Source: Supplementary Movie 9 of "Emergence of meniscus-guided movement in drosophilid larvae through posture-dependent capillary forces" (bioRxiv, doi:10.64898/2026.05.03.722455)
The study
The authors compare how larvae of several drosophilid species behave on water, and study the posture and body mechanics involved, including how the posterior end (tail) changes length.

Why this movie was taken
It belongs to a test of what powers changes in tail length. Two ideas were considered: muscles local to the posterior end, or pressure transmitted from elsewhere in the body. A Scaptodrosophila coracina larva was fed banana medium with carbon black for 24 h from the second instar, so that the gut looks dark and serves as an internal reference; it was filmed as a third instar burrowing in 0.5% agar. No genetic manipulation or fluorescent marker is described. Single view through a stereomicroscope with a colour camera. Recordings were made at 30 frames per second for 1 min; this file has 61 frames, and its exact time span is not stated. No clock, scale bar or labels are seen in the first and last frames. The authors measured anterior length (anterior tip to A1/A2 boundary) and posterior length (posterior tip to A7/A8 boundary).

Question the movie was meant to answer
How do the shape and length of the different body regions and the position of the dark gut change over time, and are changes in one region related to changes in another?

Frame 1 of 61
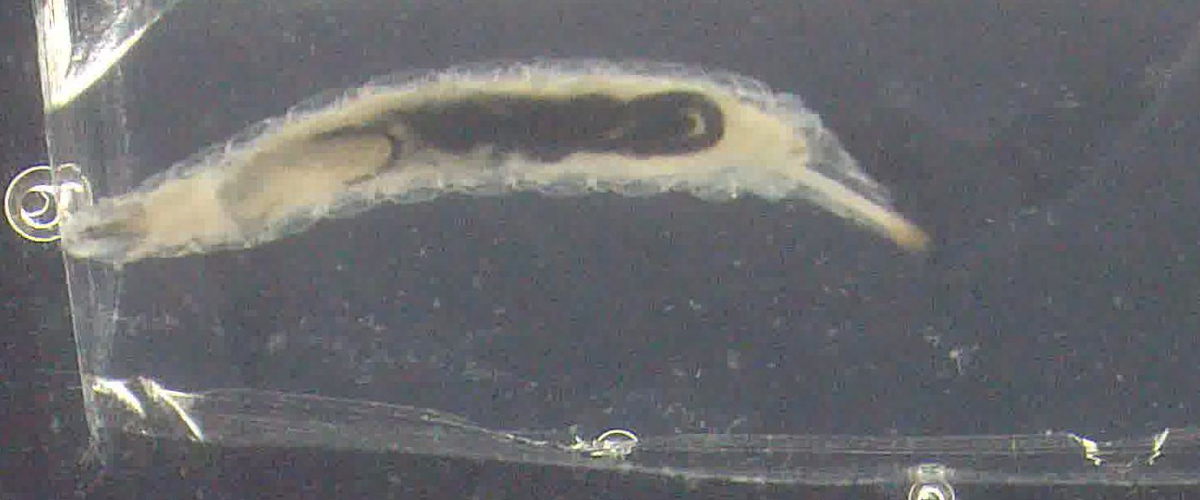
A fly larva works as a fluid-filled cylinder: segmental body-wall muscles pull on a soft cuticle around nearly incompressible haemolymph, fat body and gut. Contraction in one region can therefore displace fluid and organs into another. In crawling Drosophila larvae the two body ends are already coupled: the head extends and the tail contracts in the same pistoning phase (PMC10409504). Here the head lies at the agar edge, where the dark mouthparts show through the cuticle. The body tapers at the other end into a slender tail with a brownish tip, probably the posterior spiracles. Digging Drosophila larvae keep these in air while the head is buried (PMC5584988), so extending the tail could help keep an air supply.

The carbon meal fills the midgut through the middle of the trunk and ends in a rounded bend well short of the tail base, giving an internal landmark. If pressure drives the tail, its length should change together with shortening elsewhere and perhaps gut displacement; local muscles could change it independently, although coincidence alone would not prove pressure transmission.

At this moment the tail is drawn out and narrow, the trunk is gently arched, and the anterior body tapers without obvious telescoping. Whether the tail is fully extended, and whether the gut is moving, cannot be judged from one frame.

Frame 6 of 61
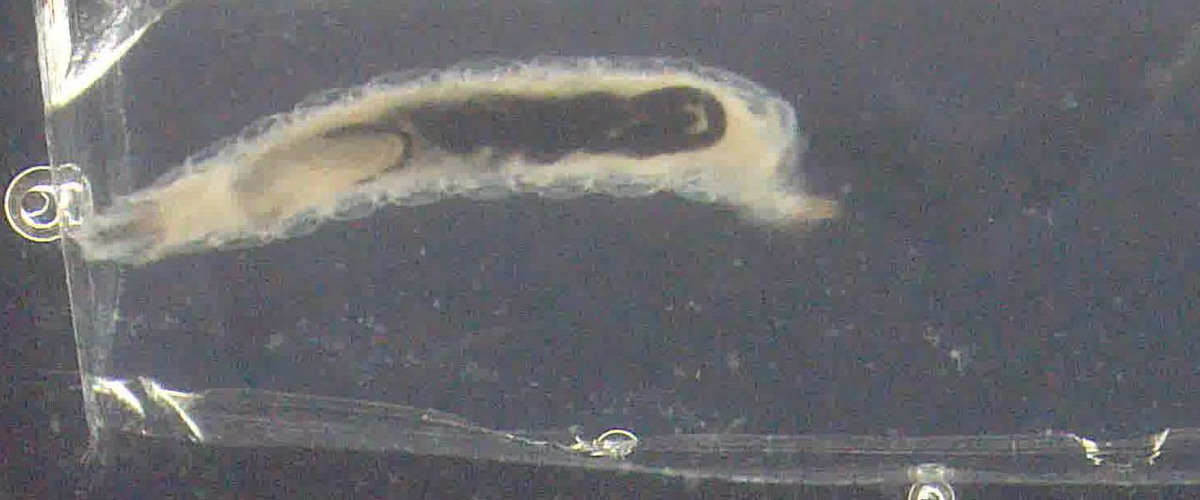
The larva is pulling its tail in. The posterior end shortens steadily to a stub, with the brownish tip drawn toward the trunk and turning to point more directly backward. The narrow pale core shortens and the tail base becomes broad and blunt, while the translucent cuticle stretched along the tail gathers into a rounded shoulder. This looks like telescoping of the terminal segments, with fluid and soft tissue probably returning to the tail base.

The rear bend of the carbon-filled gut stays almost in place, so the tail shortens without dragging the whole midgut with it. The head slides back out of the agar edge, and the pale front part of the gut follows by slightly less. The front of the body therefore does not lengthen as the tail shortens and is, if anything, a little shorter, the opposite of what a simple exchange of fluid between the two ends predicts.

Local longitudinal muscles could produce this retraction, but falling internal pressure with elastic recoil could too. A nearly still hind gut bend does not exclude pressure, because haemolymph can move around the gut and the broadened tail base may hold what the tail gives up. Re-extension will be the more telling phase.

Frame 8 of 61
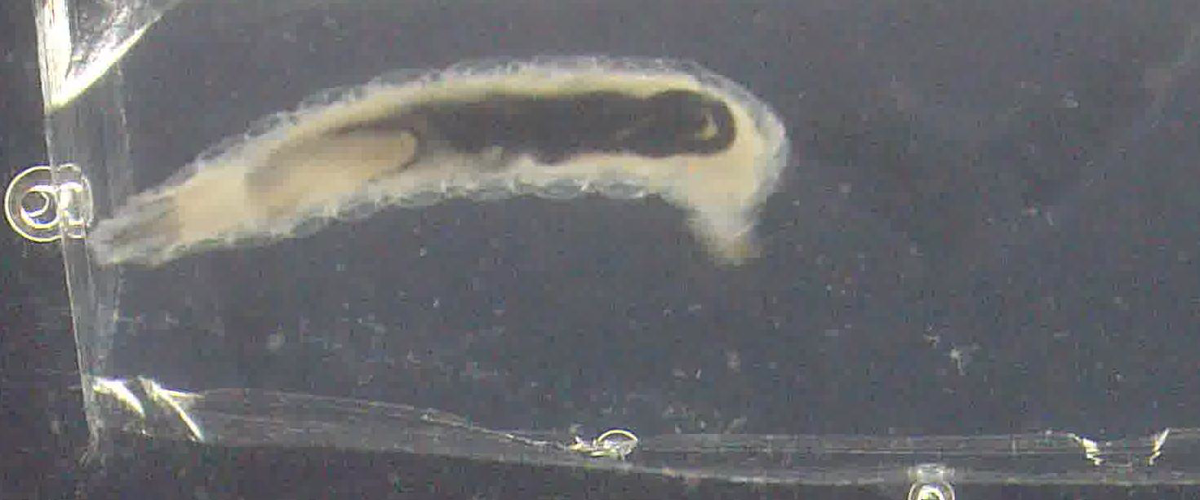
The larva now bends its terminal segments toward the concave, probably ventral, side of the body. The shortened tail swings from pointing backward to nearly a right angle with the trunk, while the opposite body wall rounds into a smooth curve. Pressure alone pushes on all sides, so this one-sided bend most likely needs stronger longitudinal muscle contraction on the concave side, with haemolymph pressure keeping the bend from collapsing. That shows steering of the tail, not what sets its length, and the blurred tip may be tilting out of focus, making its true length uncertain.

The head, pale anterior gut and rear gut bend all shift slightly backward by similar amounts, so the gut is mostly carried with the trunk. The rear body wall meanwhile comes forward, narrowing the space behind the gut bend. Fluid and fat body there are probably being redistributed around the bend, but the anterior body shows no clear length change to pair with it.

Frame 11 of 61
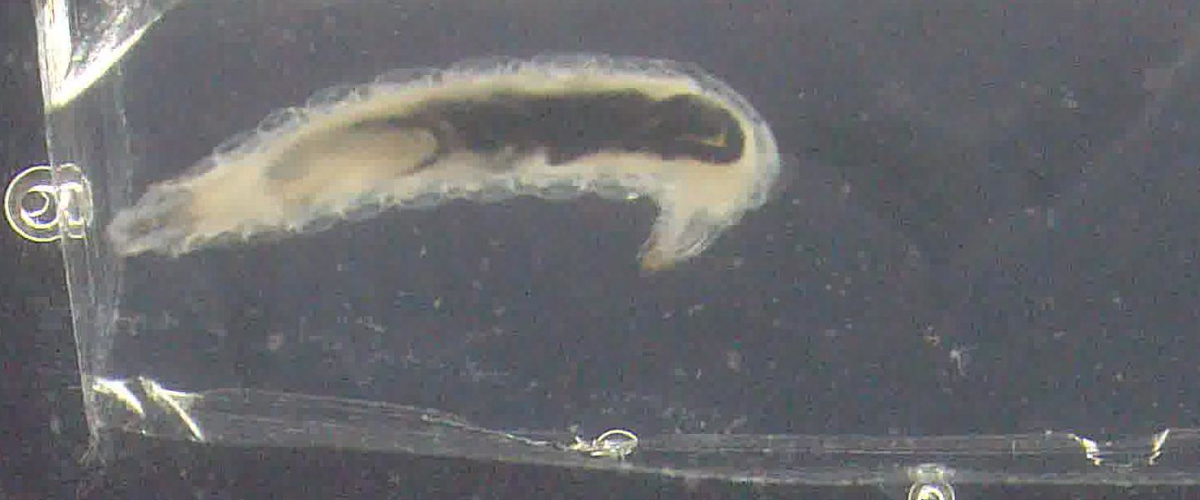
The larva curls its terminal segments further, so the tail passes a right angle and its brownish tip now points partly toward the head along the concave, probably ventral, side. The skin at the inner corner closes into a sharp angle while the outer wall stretches into a smooth arc, as expected if longitudinal muscles on the concave side keep shortening. The tail also looks slimmer and perhaps slightly longer, but it was blurred earlier, so tilting back into focus could explain that.

The front of the body is drawn backward at a steady pace, with the head and pale anterior gut moving together, so this is not clear anterior telescoping. The carbon-filled bend moves backward only about half as far and tips toward the tail, while the rear wall comes forward and squeezes the space behind it. The trunk is therefore being compacted from both ends, which could raise pressure near the tail base before the tail begins to lengthen much.

The one-sided bend still points to local muscle, because pressure alone has no preferred side. Head withdrawal and tail curling run on together, however, so their timing does not separate the two. Control of tail length remains unresolved.

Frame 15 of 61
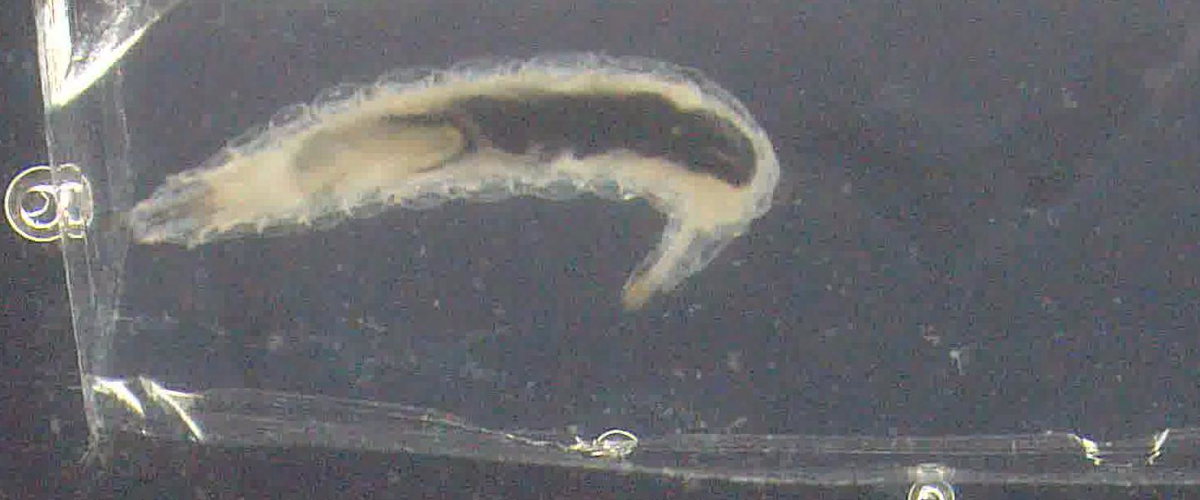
The larva is now re-extending its tail while still bent, the phase most useful for separating the two ideas. The tail lengthens steadily and keeps pointing partly headward, its pale core becoming a longer, narrower rod as the folded cuticle of the tail base draws out into a taper. This is probably the terminal segments telescoping outward.

The head withdraws from the agar edge over the same steps, and the pale anterior gut shifts backward slightly more than the head. The carbon-filled bend slides back and down toward the tail base, while the rear body wall barely moves. The trunk is therefore shortening and crowding its contents rearward as the tail grows, as expected if trunk muscles pressurise the haemolymph and inflate the tail.

Longitudinal muscles in the tail can only shorten it, so they could allow extension by relaxing, though local circumferential squeezing could also contribute. The anterior region's own shortening is not clearly resolved, and the match in timing remains a correlation.

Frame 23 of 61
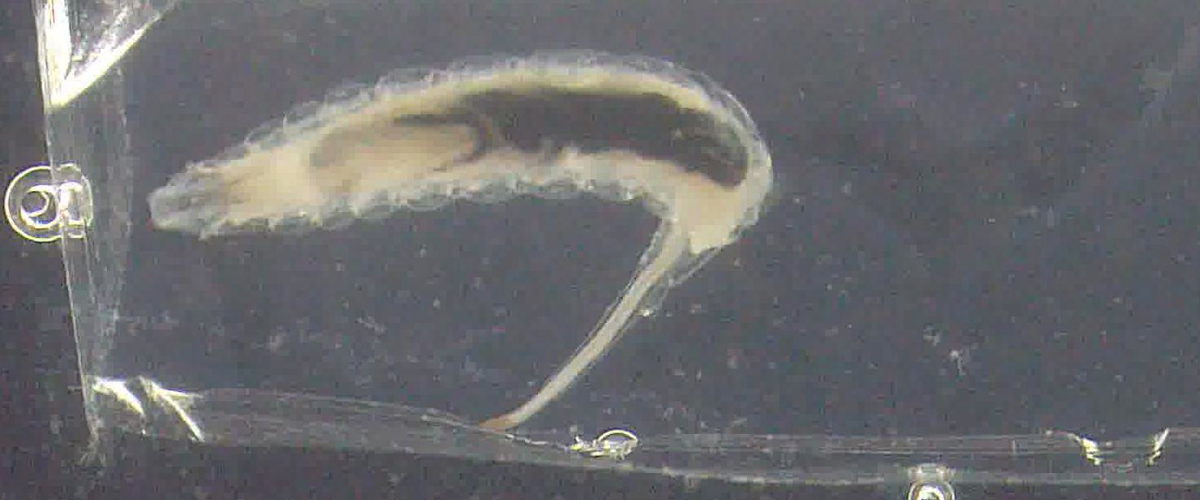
The larva drives its tail out to roughly three times its earlier length. Extension is fast at first, then slows and nearly stops as the brownish tip, probably bearing the spiracles, reaches the lower agar boundary. The pale core, perhaps mostly tracheae, thins within the first few steps and then keeps its width while the tail goes on lengthening. That fits a core being drawn out from the trunk, with the terminal cuticle unfolding around it, better than one simply stretched thin.

The head draws backward and blunts while the tail grows, and the two slow together. The pale anterior gut also moves backward, whereas the carbon-filled bend and rear wall move slightly forward, so the trunk shortens from both ends. The bend no longer slides toward the tail base as before. Instead, pale tissue, probably fat body, bulges into a blunt lobe there, as if pushed rearward but too bulky to enter the tail.

Shared timing and crowding strengthen the case for transmitted haemolymph pressure, with local muscles probably gating and aiming the tail. Pressure itself is not measured, and the near-stop could reflect contact, full extension or steady trunk contraction.

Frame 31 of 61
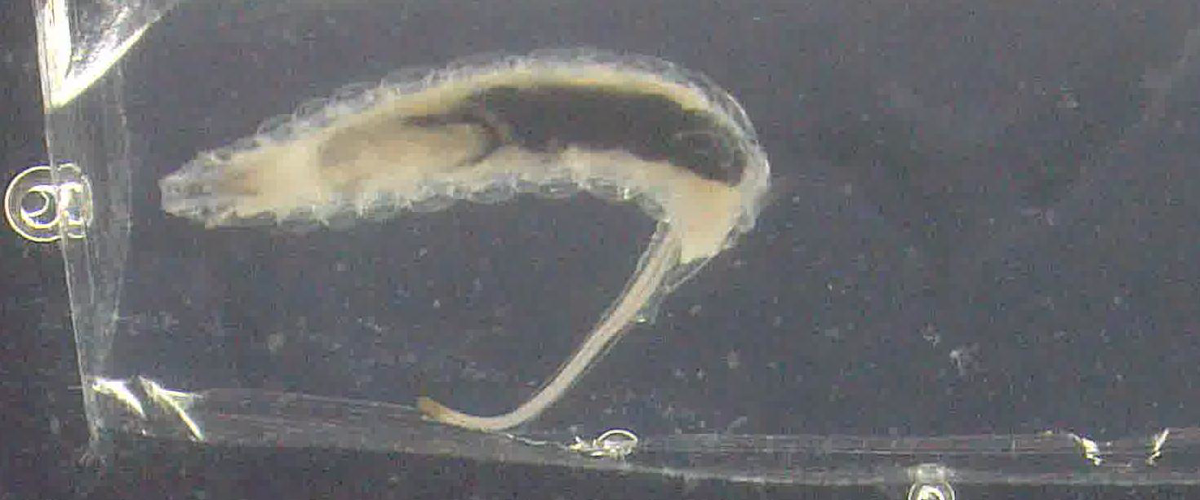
The larva keeps lengthening its tail, more slowly than in the main extension. The terminal segments bend on reaching the agar boundary, and the brownish tip creeps headward along it, adding roughly a fifth to the tail's length. Contact therefore did not end extension, correcting one explanation I offered for the earlier near-stop. The boundary probably deflects a pressurised but flexible tube, although the tip lifting slightly in the last steps could also reflect muscle contraction on the concave side.

The head draws back slightly and steadily over the same interval, with the pale anterior gut carried along by a similar amount. The carbon-filled bend and rear wall edge slightly forward, so the trunk keeps compacting without the dark gut entering the tail. Pale tissue still fills the tail base.

This slow, paired change fits sustained trunk contraction displacing haemolymph into the tail, but gradual relaxation of tail retractors could contribute. The gut need not move rearward if fluid passes around it.

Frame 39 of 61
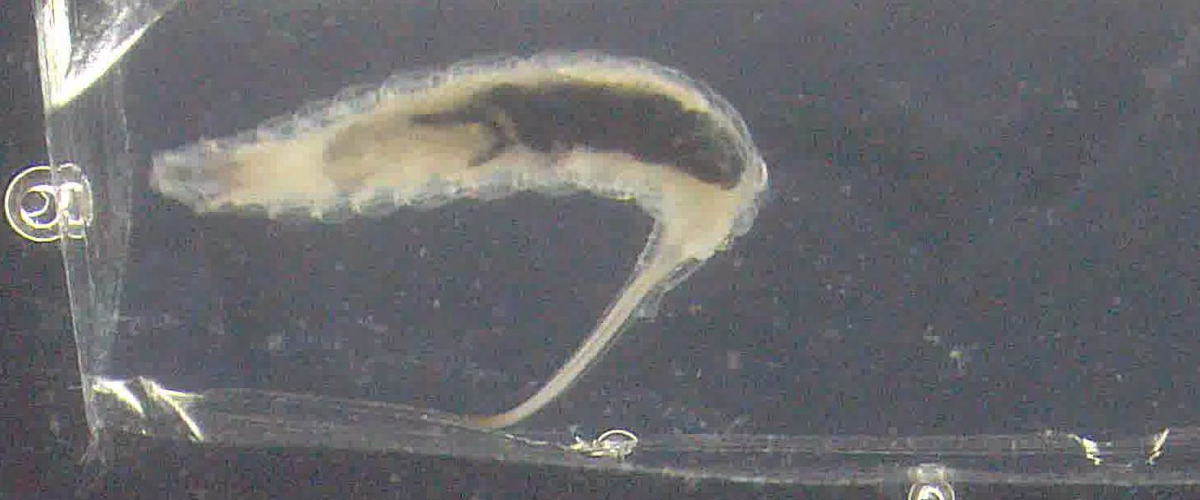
The larva first adds slightly more tail length, then reverses at both ends, and the head moves first. Its front edges forward over the last steps in which the tail is still fully extended; about half the advance seen here is made before the tail shortens at all. Then the tail switches abruptly to retraction: the brownish tip is pulled back along the boundary and loses its headward hook, undoing roughly the gain made since contact. The tail base thickens, and its blunt pale lobe now grades smoothly into the tail.

As the tail shortens, the clear front segments keep pushing forward, become fuller, and begin to lift toward the convex, probably dorsal, side. The pale anterior gut does not advance with them. This is therefore probably true anterior lengthening, not the whole body sliding forward, while the one-sided lift suggests unequal pull by the anterior muscles. The rear dark bend stays nearly in place.

Opposite changes at the two ends fit haemolymph exchange. Because the head leads, the exchange probably starts with relaxing anterior or trunk muscles lowering pressure and letting the tail recoil or be pulled in, rather than with the tail squeezing fluid forward. The dark gut's front loop also changes shape late, perhaps through its own contraction.

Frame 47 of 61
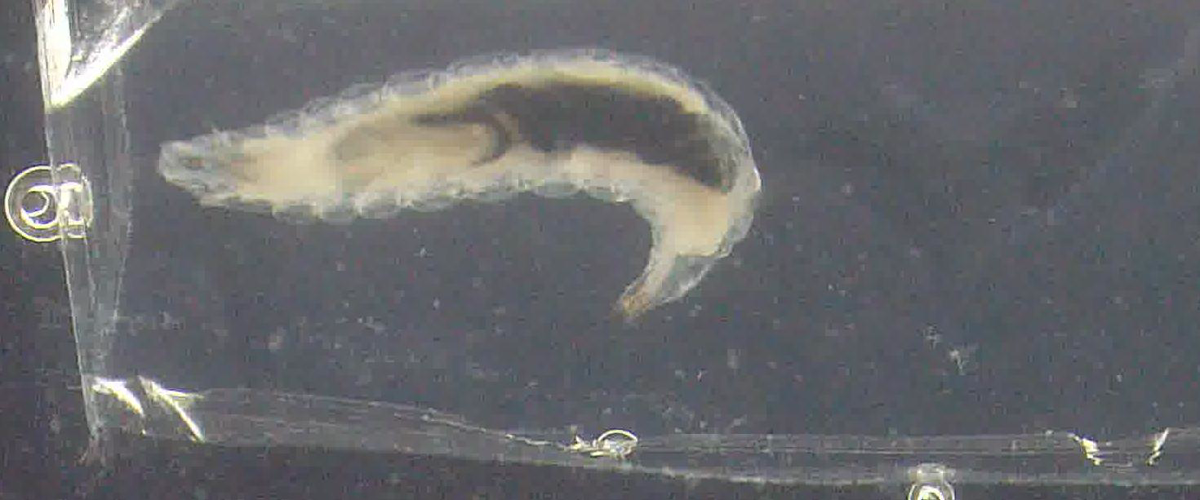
The larva completes the retraction, pulling its tail in to roughly a third of its starting length, quickly at first and then slowing to a stop. The pale core becomes a short, thicker stub, while clear cuticle gathers into a loose sleeve on the outer side of the tail base, supporting telescoping of the terminal segments. The stub stays curved headward, so the larva can shorten its tail without straightening it.

While the tail shortens fastest, the head advances only slightly and mostly swings up toward the convex, probably dorsal, side, a one-sided bend that needs unequal anterior muscle pull. It then turns around and draws back before the tail has finished shortening, lowering again as it goes. The rear wall and dark gut bend edge forward, so the trunk is compacting again while the tail is still coming in. Anterior length therefore does not track tail length step for step, weakening a strict one-to-one exchange. The slender tail may hold too little fluid to lengthen the wider anterior body much, and the broadened tail base or trunk could take up the rest.

Active longitudinal retractors in the tail, probably helped by elastic recoil, explain this phase well. Falling pressure could permit the early part, but the late part runs against renewed trunk shortening, so local muscle may retract what pressure extends.

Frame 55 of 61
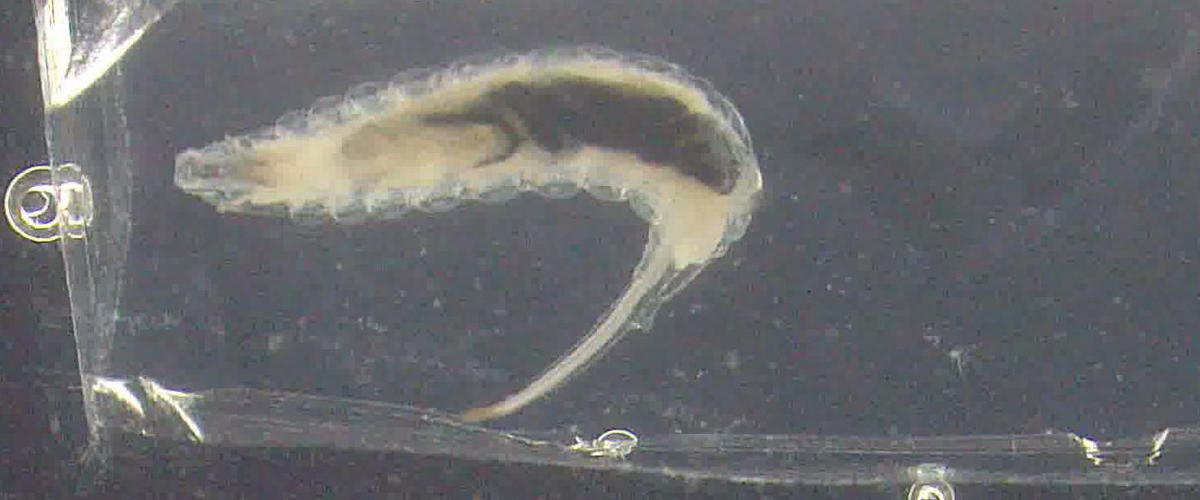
The larva re-extends its tail, and this second cycle shows the order of events better. The head is already drawing back while the tail is a motionless stub, and most of its remaining withdrawal is over by the time the tail reaches about half its new length. The tail then grows to more than two and a half times the stub's length, slowing as the tip nears the lower agar boundary. Shortening that leads extension fits trunk muscles first pressurising the haemolymph, with the tail following. The later growth, with the head nearly still, suggests relaxing tail retractors or slow fluid flow also set the pace.

The front of the dark gut shifts slightly backward while its rear bend stays put, so the trunk compacts without the gut entering the tail. Pale tissue, probably fat body, again bulges as a blunt lobe at the tail base. The pale core slides out past a loose clear sleeve that is left behind on the outer side, strengthening the case for telescoping. Repetition makes coincidence less likely, but pressure remains inferred.

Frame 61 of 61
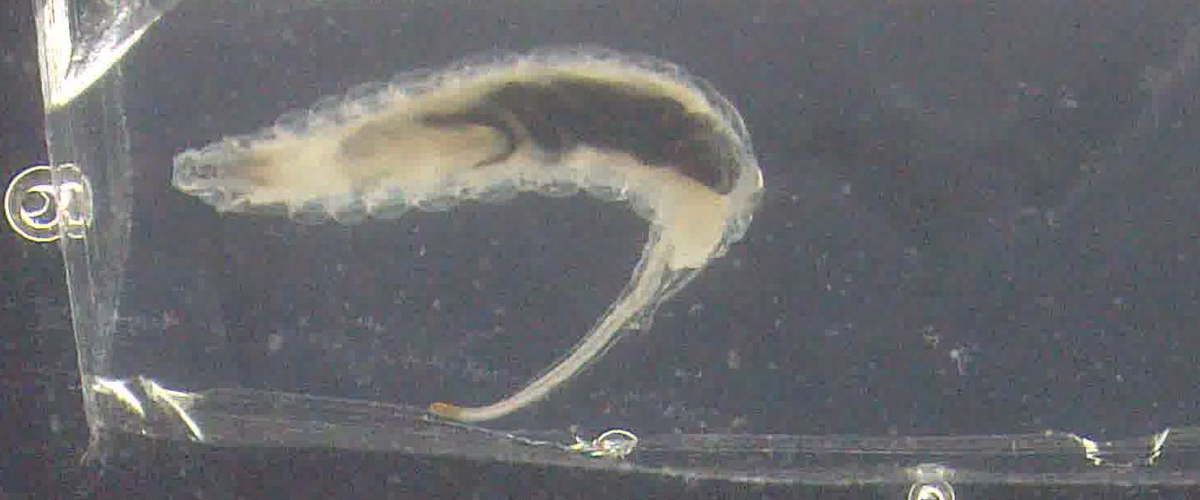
The larva finishes its second extension by creeping: the tail gains roughly a tenth in length, its brownish tip turning headward along the agar boundary, then it stops over the last few steps. The pale core keeps its width as it lengthens, and the clear sleeve stays behind at the tail base, consistent with the last of the telescoped cuticle sliding out rather than the tail being stretched thinner.

The head does not withdraw this time and, if anything, edges forward by a barely resolvable amount, while the rear gut bend, rear wall and pale basal lobe hold still. In the first cycle a similar creep came with slight head withdrawal, so late tail growth does not require further visible anterior shortening. Trunk pressure already raised and held could still drive it as the tail retractors relax or fluid seeps in slowly.

Across both cycles, the main extensions accompany or follow anterior shortening, which favours transmitted pressure, with local muscles probably bending and retracting the tail. Without pressure or muscle recordings, that remains an inference.

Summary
The larva behaves as a pressurised, muscle-walled tube with a tail that probably telescopes. Contracting trunk muscles can displace haemolymph and soft tissue, while tail muscles probably retract and aim the terminal segments. The file's time span is not stated, so times are frame numbers. The larva pulled in its tail, which began at well under half its later maximum length (1–6), then curled the stub headward along the concave, probably ventral, side (8–11). It re-extended the bent tail about threefold as the head drew back and the trunk shortened (15–23), then lengthened it slowly along the agar boundary (to 37). The head began to push forward around 35–36, before tail retraction started between 37 and 38, then lifted toward the convex side; retraction was complete by 47. Head withdrawal resumed at about 44, before the second extension began after 48; slow creep finished that extension by 61. The carbon-filled gut never entered the tail. Its rear bend slid toward the tail base early in the first extension, but otherwise stayed near the rear wall while pale tissue, probably fat body, filled the tail base.

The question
The movie answers partly. Tail length and the front of the body often change in opposite directions: the head draws back during both main extensions (15–23, 47–55), and the clear front segments lengthen around the start of retraction (35–39). The anterior change comes first at that reversal and at the start of the second extension. This supports transmitted pressure, with the trunk leading. Frame 15 adds rearward gut movement, but the gut does not follow every tail change. The pairing is not strict: between frames 1 and 11 the head drew back although the tail had mostly been shortening and curling, head movement reversed while the second retraction was still running (44–47), and the last creep came without head withdrawal (61). In the paper's companion movie of this species, the tail also makes much of its early extension with the head almost still. Local muscle therefore probably contributes, especially to bending and retraction. Much head movement reflects whole-trunk shortening, the segment boundaries were not measured here, and pressure was not recorded.

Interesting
First, trunk and dark gut shorten along the body across frames 1, 11, 23 and 47, the gut by about a quarter, and the gut thickens, without recovering when the tail retracts. Sustained trunk tone may set a baseline pressure while tail muscles gate its use. I am fairly sure of the compaction but not the cause, since curling or gut contraction could contribute. Tracking segment boundaries and gut volume in two views, with muscle calcium imaging, would test it.

Second, the pale tail core keeps nearly the same width from about frame 19 to 37 while the tail lengthens by more than half. Simple stretching should thin it, so it is probably drawn out of the trunk; in the companion movie the wavy tracheal trunk straightens as the tail extends. Moderate confidence, because the core was not labelled. Marking points along the cuticle and tracheae would separate unfolding from stretch. The creep at the end of both extensions could be slow fluid flow or relaxing retractors; pressure recording with tail-muscle imaging could separate them.

Third, the tail stays bent from frame 8 through both cycles, and its tip turns headward at the boundary each time. The larva may steer it to search for air, or the agar may deflect it passively; low confidence. Varying boundary angle and air access would tell.

